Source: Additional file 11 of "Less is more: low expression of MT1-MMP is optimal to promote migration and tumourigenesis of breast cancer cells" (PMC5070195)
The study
The authors make human MCF-7 breast cancer cell lines that stably overexpress different amounts of the membrane protease MT1-MMP (MMP-14), which parental MCF-7 cells lack, and compare their behaviour in 2D culture, 3D culture and chicken embryos.

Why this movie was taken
It is one of four matching movies of 3D culture (parental cells and lines C1, C2 and C3). By file number this one is line C2, the middle expresser (MT1-MMP mRNA about 1,100 times parental). Cells were embedded in 50 % Matrigel, where MCF-7 cells grow as colonies, and filmed between days 2 and 5 of culture at 37 °C, 5 % CO2. Single panel, transmitted light at 20×, with no fluorescent marker described; the orange tone is not a label. Z-stacks (100 µm, 5 µm steps) were taken every 30 min for 72 h, and the clearest focal planes were chosen for the movie, so focus may change between frames. The printed clock runs from 00:00 to 72:00 (hours:minutes). Scale bar 100 µm.

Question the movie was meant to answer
How do the shape, outline and surroundings of the colonies change, if at all, over three days in Matrigel?

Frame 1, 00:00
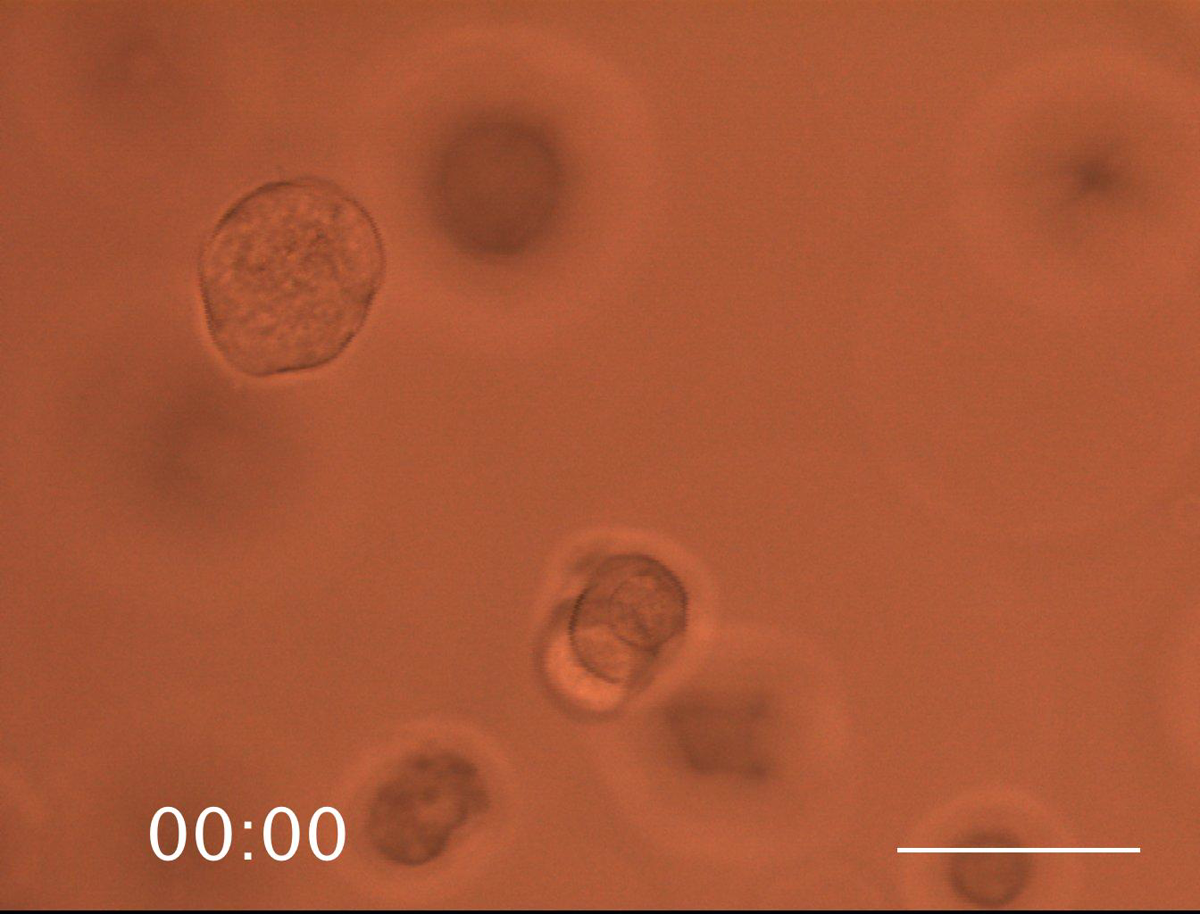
These are MCF-7 breast cancer cells embedded in Matrigel, a laminin- and collagen IV-rich gel resembling basement membrane. MCF-7 cells are epithelial: E-cadherin junctions hold daughter cells together after division, so parental cells typically build compact, rounded colonies that expand by pushing on the gel. This line adds MT1-MMP, a membrane-anchored protease that can cleave matrix proteins at the cell surface, activate proMMP-2 and shed surface receptors. The movie asks whether a colony carrying that enzyme stays smooth and confined, or alters its outline and the gel around it. No label reports the protease or matrix cleavage, so only shape, movement and visible texture of the gel can testify.

On day 2 the system is at an early, mostly compact stage. The largest sharp colony, about 75 µm across, has a continuous, smooth border and cells packed too tightly to tell apart, which fits strong cohesion. A smaller cluster, roughly 60 µm long, still shows individual rounded cells overlapping, so it probably holds only a few. Other colonies lie at different depths; one nearby looks angular, but it is too defocused to call its corners protrusions. The gel around the sharp colonies shows no visible tracks or cavities, although proteolysis at molecular scale would be invisible here.

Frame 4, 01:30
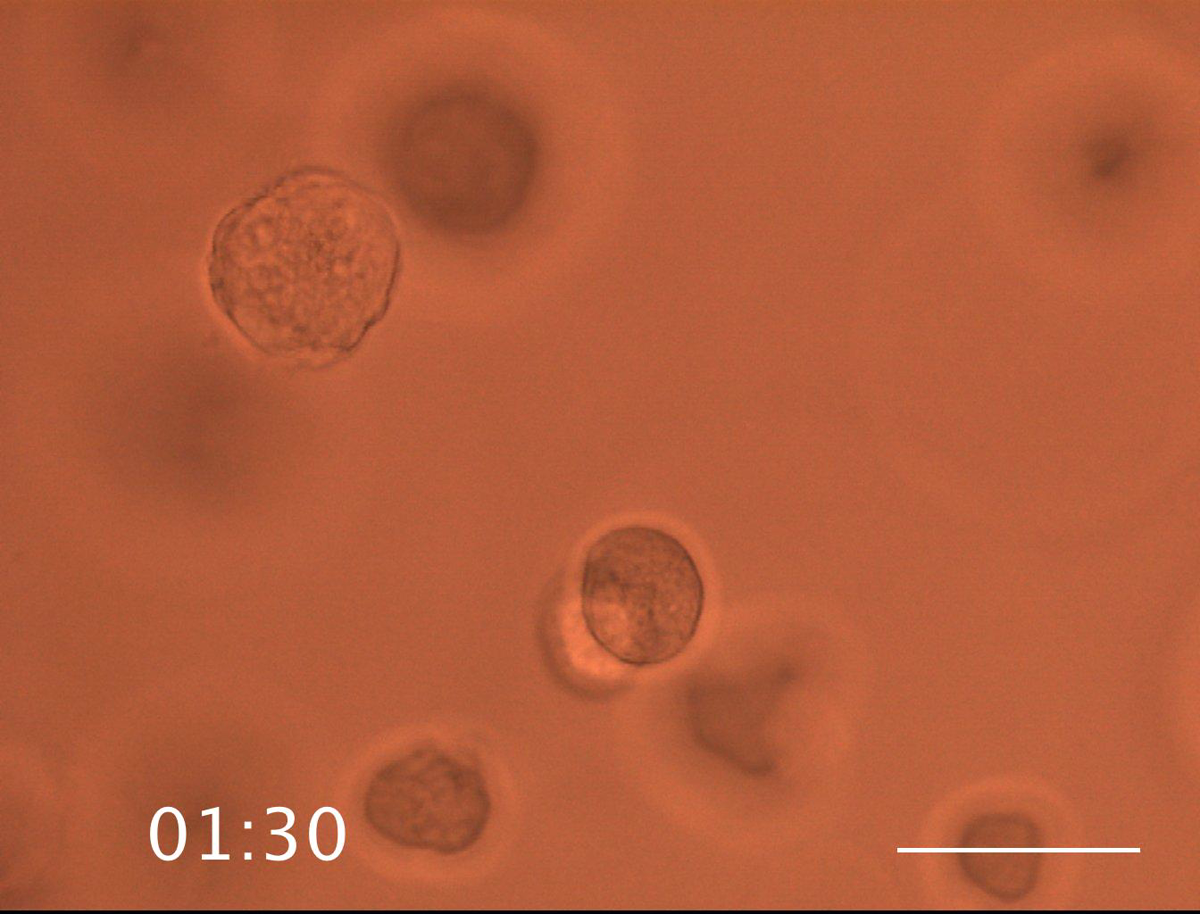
Over these 90 minutes the colonies remodel themselves rather than invade. The small cluster probably compacts in part: its separately rounded cells, still distinct at 00:30, merge by 01:00 into one smooth contour about 50 by 57 µm, and stay that way at 01:30, although a bright, out-of-focus lobe still sits against one side. Thirty minutes is too short for growth to explain this. More likely, the cells widen their E-cadherin contacts while cortical actomyosin flattens the outer surface, although a different focal plane or rotation could also hide the cell borders. The irregular cluster near it also becomes rounder and fuller.

The large colony keeps its size, but its border turns slightly scalloped, perhaps because individual surface cells bulge. It and its deeper-or-shallower neighbour come about 14 µm closer in projection, moving differently from each other, so uniform stage drift cannot explain it; the gel may be yielding or the colonies migrating. The blurred angular colony becomes more concave, suggesting active shape change. No cell visibly leaves a colony, and no track appears in the gel.

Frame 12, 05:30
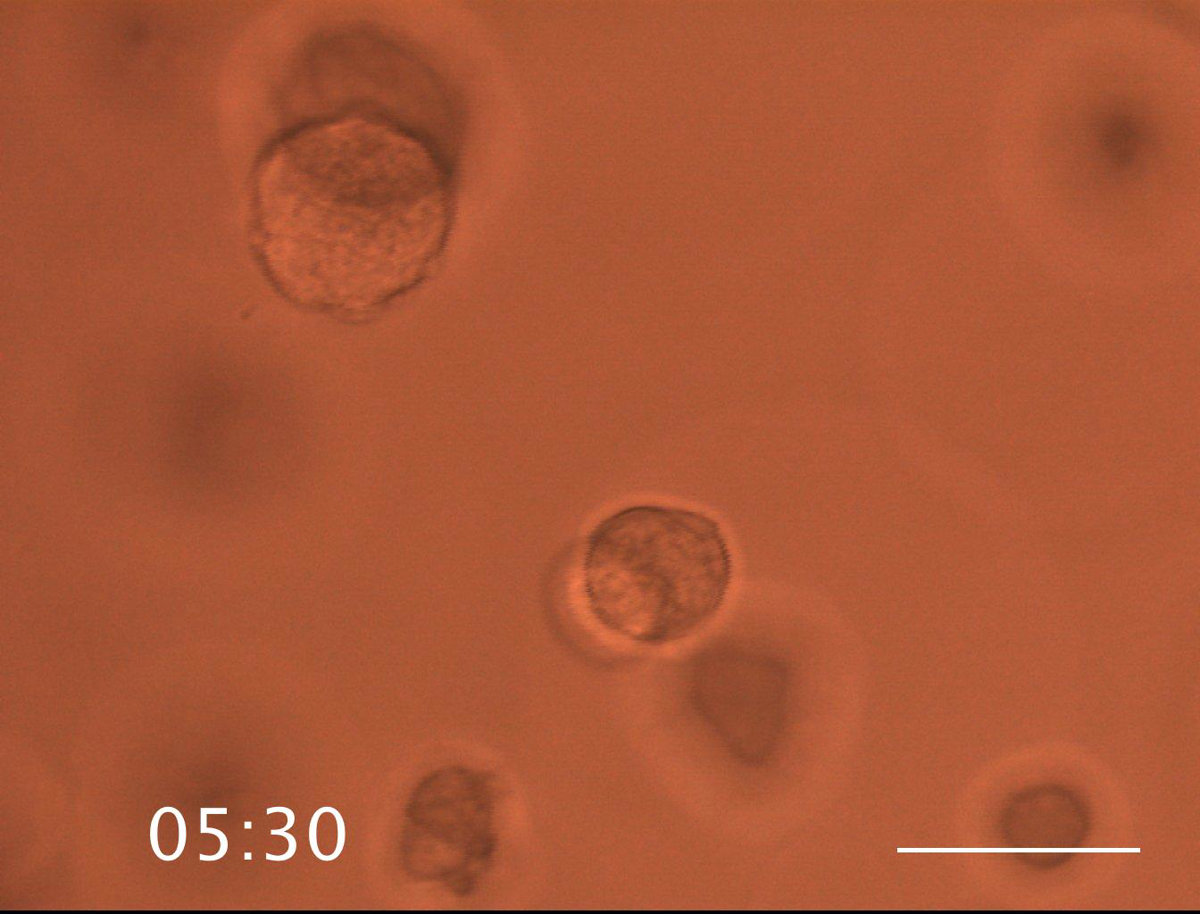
Whole colonies are moving through the gel while staying coherent. The large colony shifts about 28 µm in four hours and its neighbour about 46 µm, several times more than distant blurred colonies move. The neighbour swings around it until the two overlap in projection, and its texture sharpens, so they may now lie closer in depth. This could be collective migration, with surface cells gripping matrix through integrins, or mutual pulling through a deformable or softened gel. MT1-MMP could aid this by cleaving matrix, but this movie alone cannot show that. Overlap is not yet proof of contact or fusion.

Shape is more fluid in the other colonies. The small cluster has not finished compacting: its side lobe comes nearer to focus at 04:00 as a second rounded contour overlapping the main one, and is still there at 05:30. The angular colony fills its concavity and becomes wedge-shaped, while the irregular cluster repeatedly changes outline and ends narrow, with a cell-sized lobe at one end. Its earlier rounding was therefore transient. Cell rearrangement or colony rotation could explain both, and no cell clearly detaches.

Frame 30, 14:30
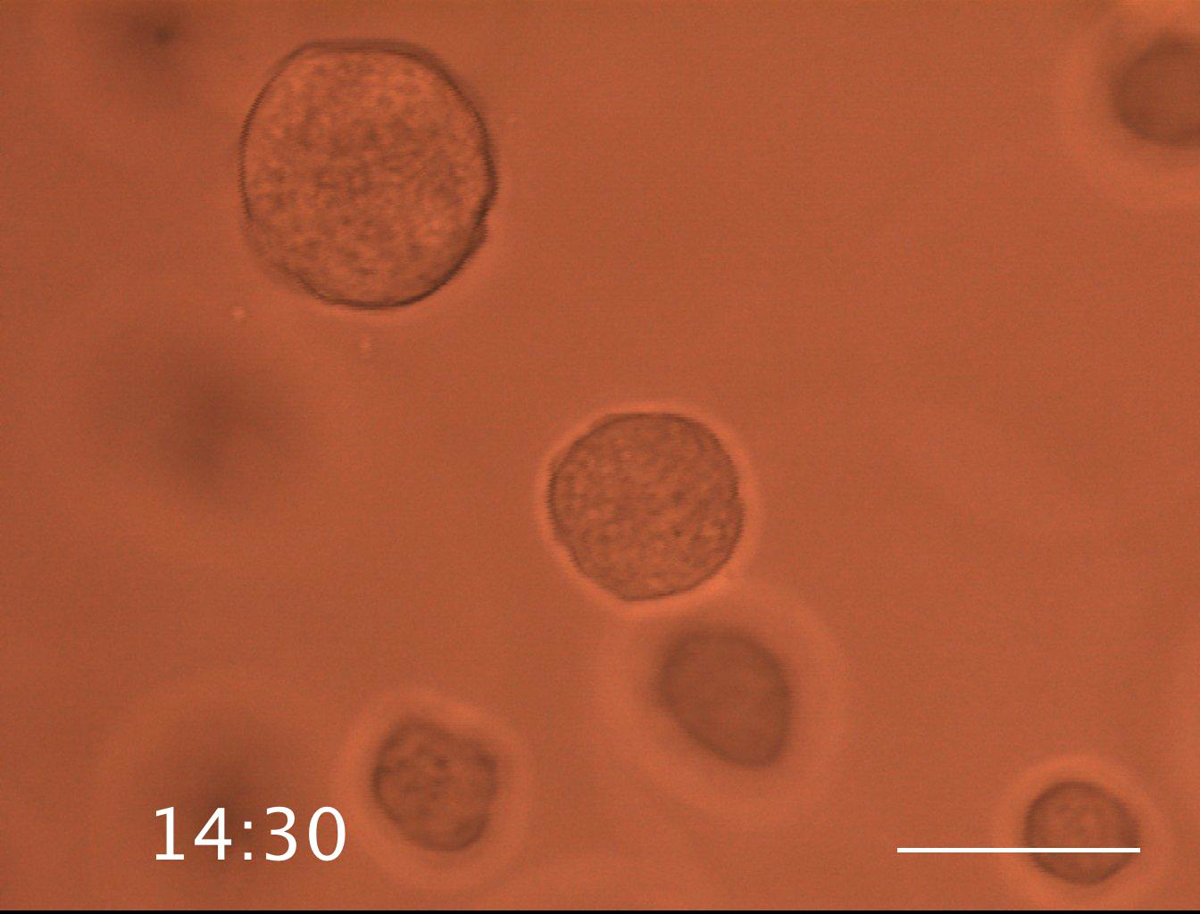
Two colonies have fused, which settles whether their earlier overlap meant contact. At 08:30 they meet at a sharp cleft but still lie on different sides of focus, and at 09:00–09:30 one partly overlies the other. By 10:00 they share one continuous outline with shallow notches, and by 14:30 they form a nearly round colony about 105 by 110 µm. Two spheres of roughly 80–85 µm combined would measure about 105 µm, so merging explains this size without rapid growth. Cells probably join through E-cadherin contacts, then rearrange as cortical tension minimises the outer surface, much like coalescing liquid drops. Matrix between the colonies must have been displaced or cleaved; the movie cannot say which, or whether MT1-MMP was needed.

The smaller smooth colony reaches about 78 µm, more than doubling its apparent volume in nine hours. Proliferation alone is unlikely; the bright lobe that lay against it at 05:30 disappears between 06:00 and 06:30 as the colony widens from about 58 to 65 µm, so it probably absorbed that body, though focus may contribute. The angular colony, two-lobed at 08:00–08:30, rounds into an oval. Cohesion still dominates: no cell visibly escapes.

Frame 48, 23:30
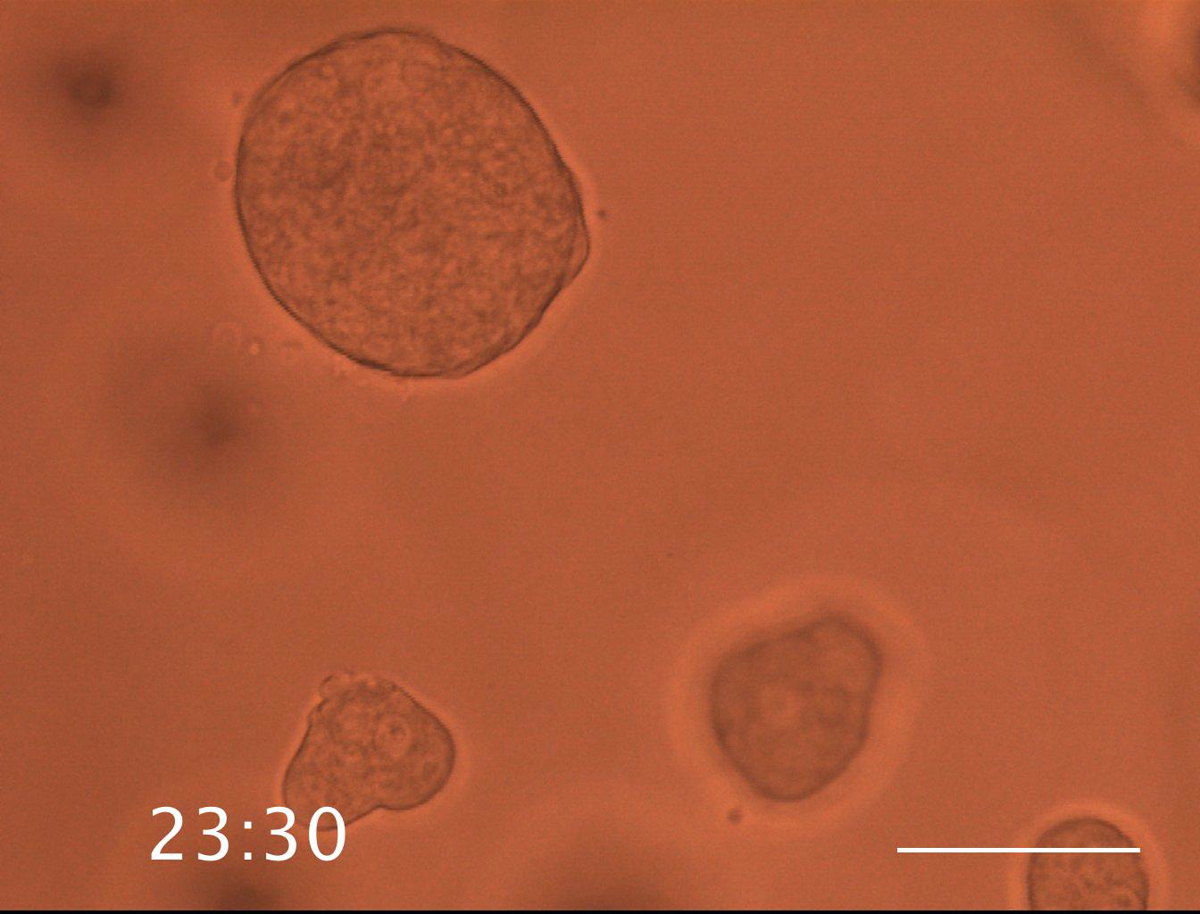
The fused colony takes in a second neighbour, so coalescence is repeated behaviour in this line. The smaller smooth colony travels about 90 µm toward it in six hours, roughly 15 µm/h and fastest near contact, while the blurred colony beside it drifts about 30 µm the other way and more distant bodies stay put, so this is not stage drift. It bulges into rounded surface lobes at 16:00 and is smooth again by 16:30, suggesting large blebs or rapid cell rearrangement. The two nearly touch at 19:00, share a broad junction by 20:30–21:00 and one notched outline at 22:00, then round up to about 145 µm, leaving one blunt corner.

Traction through the gel probably draws them together; chance encounter or a chemical cue remains possible. No track is visible behind the traveller, so matrix cleavage is unproven. Two spheres of 107 and 78 µm would make only about 119 µm, and the host had already enlarged before contact, so flattening, proliferation or absorption of out-of-plane colonies probably contributes.

Bulging is not confined to the fusing pair. The blurred colony throws out rounded lobes and a wispy extension at 22:30–23:00 and is compact again, apart from one corner, by 23:30. The irregular colony becomes lobed, with small rounded protrusions at one end. No cell clearly detaches.

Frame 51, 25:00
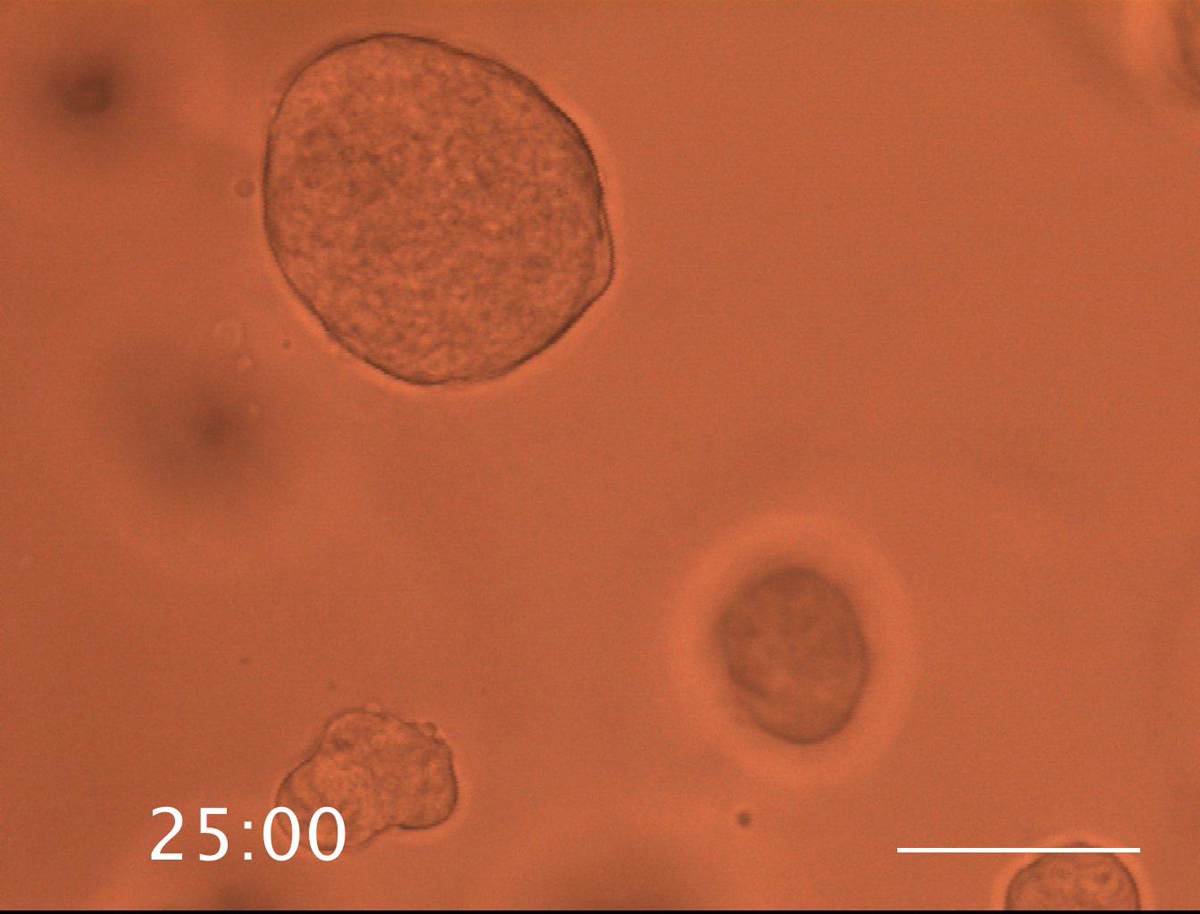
The fused colony keeps its volume and now migrates as a unit. It stays about 145 µm across but shifts roughly 12 µm in 90 minutes, while distant blurred colonies hardly move. Its blunt corner flattens by 24:30 and is back at 25:00, so this is probably not a leftover of fusion. Surface cells may be bulging and retracting, although rotation or refocusing could also do this.

The separate, slightly defocused colony loses its side lobe within 30 minutes and becomes an oval, then stays compact, as expected if cortical tension and cohesion pull its cells together. It also moves steadily, about 22 µm, leaving behind a nearby particle that barely shifts, so it travels relative to its local surroundings. That brings it nearer the fused colony, but at a different depth, and attraction is unproven.

The irregular colony's small rounded protrusions shift around its edge, which suggests blebbing or colony rotation. No cell clearly escapes, and no track appears in the gel.

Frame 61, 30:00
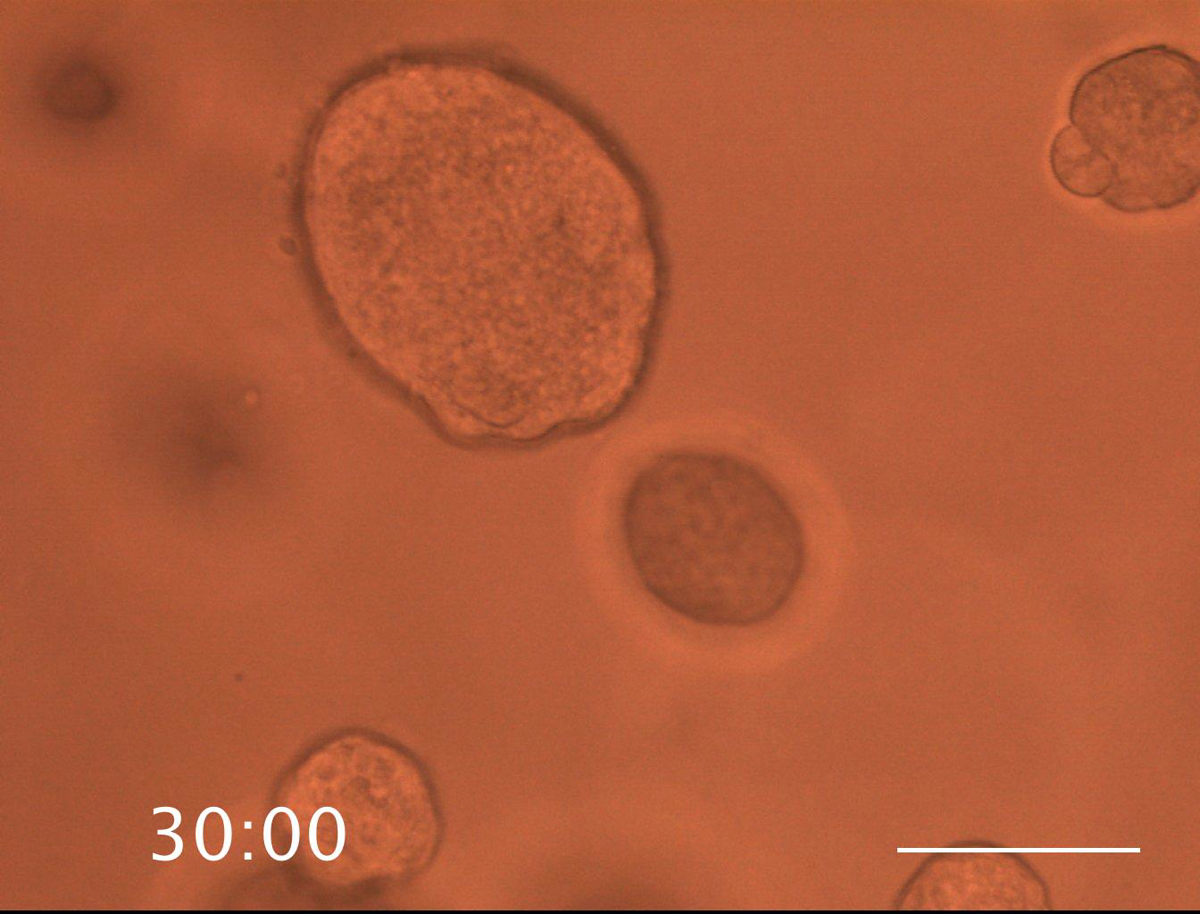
The fused colony and its oval neighbour are now closing on each other, and both contribute. The neighbour travels about 59 µm in five hours (12 µm/h) while the fused colony shifts about 23 µm toward it, cutting the projected gap from roughly 130 to 35 µm. Distant blurred colonies and gel particles move only a few µm. Reciprocal approach strengthens the case for attraction noted earlier: traction transmitted through the gel is probable, and a chemical cue is possible. Their focus still differs, so they may not yet share a depth.

The fused colony also elongates, its end facing the neighbour tapering and then blunting. That end bulges hardest: one round body of about 20–25 µm at 27:30 becomes a cluster of three at 28:00, which sinks to shallow scallops by 28:30, when another bulge shows on the flank. Ringed outlines lie just inside the end at 29:00–29:30 and only a blunt border remains by 30:00, so large blebs or partly extruded cells that were drawn back are likelier than sustained invasion.

The irregular colony loses its lobes and rounds to about 68 µm, probably through compaction, although refocusing or rotation could contribute. Colonies at the field edges also shift, one arriving with a distinct rounded lobe. No cell clearly escapes, and no track is visible.

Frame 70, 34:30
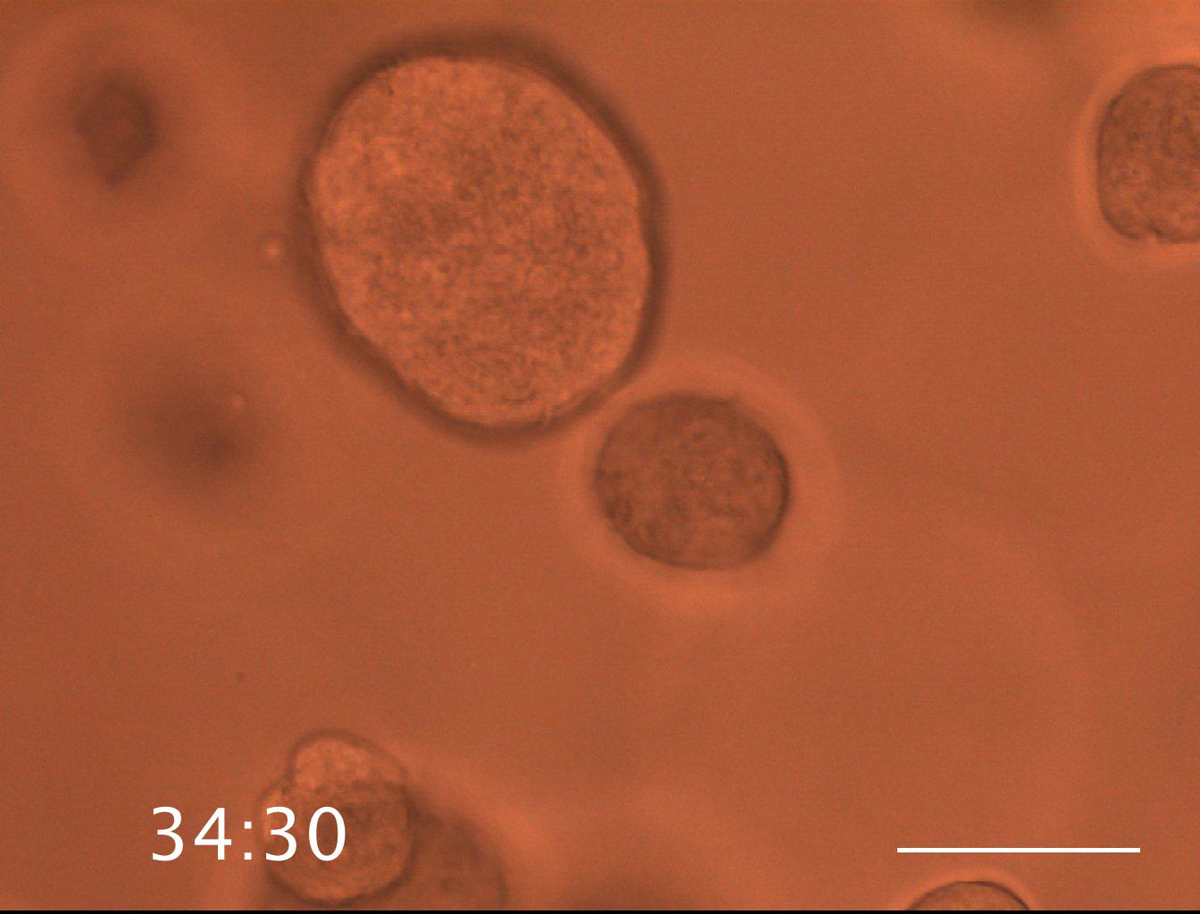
The fused colony and its neighbour resume their approach after a pause, so the attraction is intermittent. Until 32:00 the fused colony backs off about 19 µm while its neighbour moves sideways; then both reverse, and by 34:30 a gap of only about 10 µm remains in projection. Nearby gel particles barely move, excluding stage drift. Traction that builds, slips and rebuilds through integrin grips could explain this, though an elastic gel recoiling is possible. The neighbour loses a far-side corner and its internal texture sharpens, so their depths may be converging. Fusion has not begun.

The fused colony's tapered end rounds off, as cortical tension would predict. The small blurred colony on its other side also shifts about 21 µm toward it.

The edge colony's lobe moves to its underside, narrows at its base by 32:00 and is gone by 33:00. Rotation or reabsorption is likelier than escape, but detachment out of focus cannot be excluded. The irregular colony becomes capped by a rounded lobe and overlaps another body; contact is unproven. The gel shows no visible tracks.

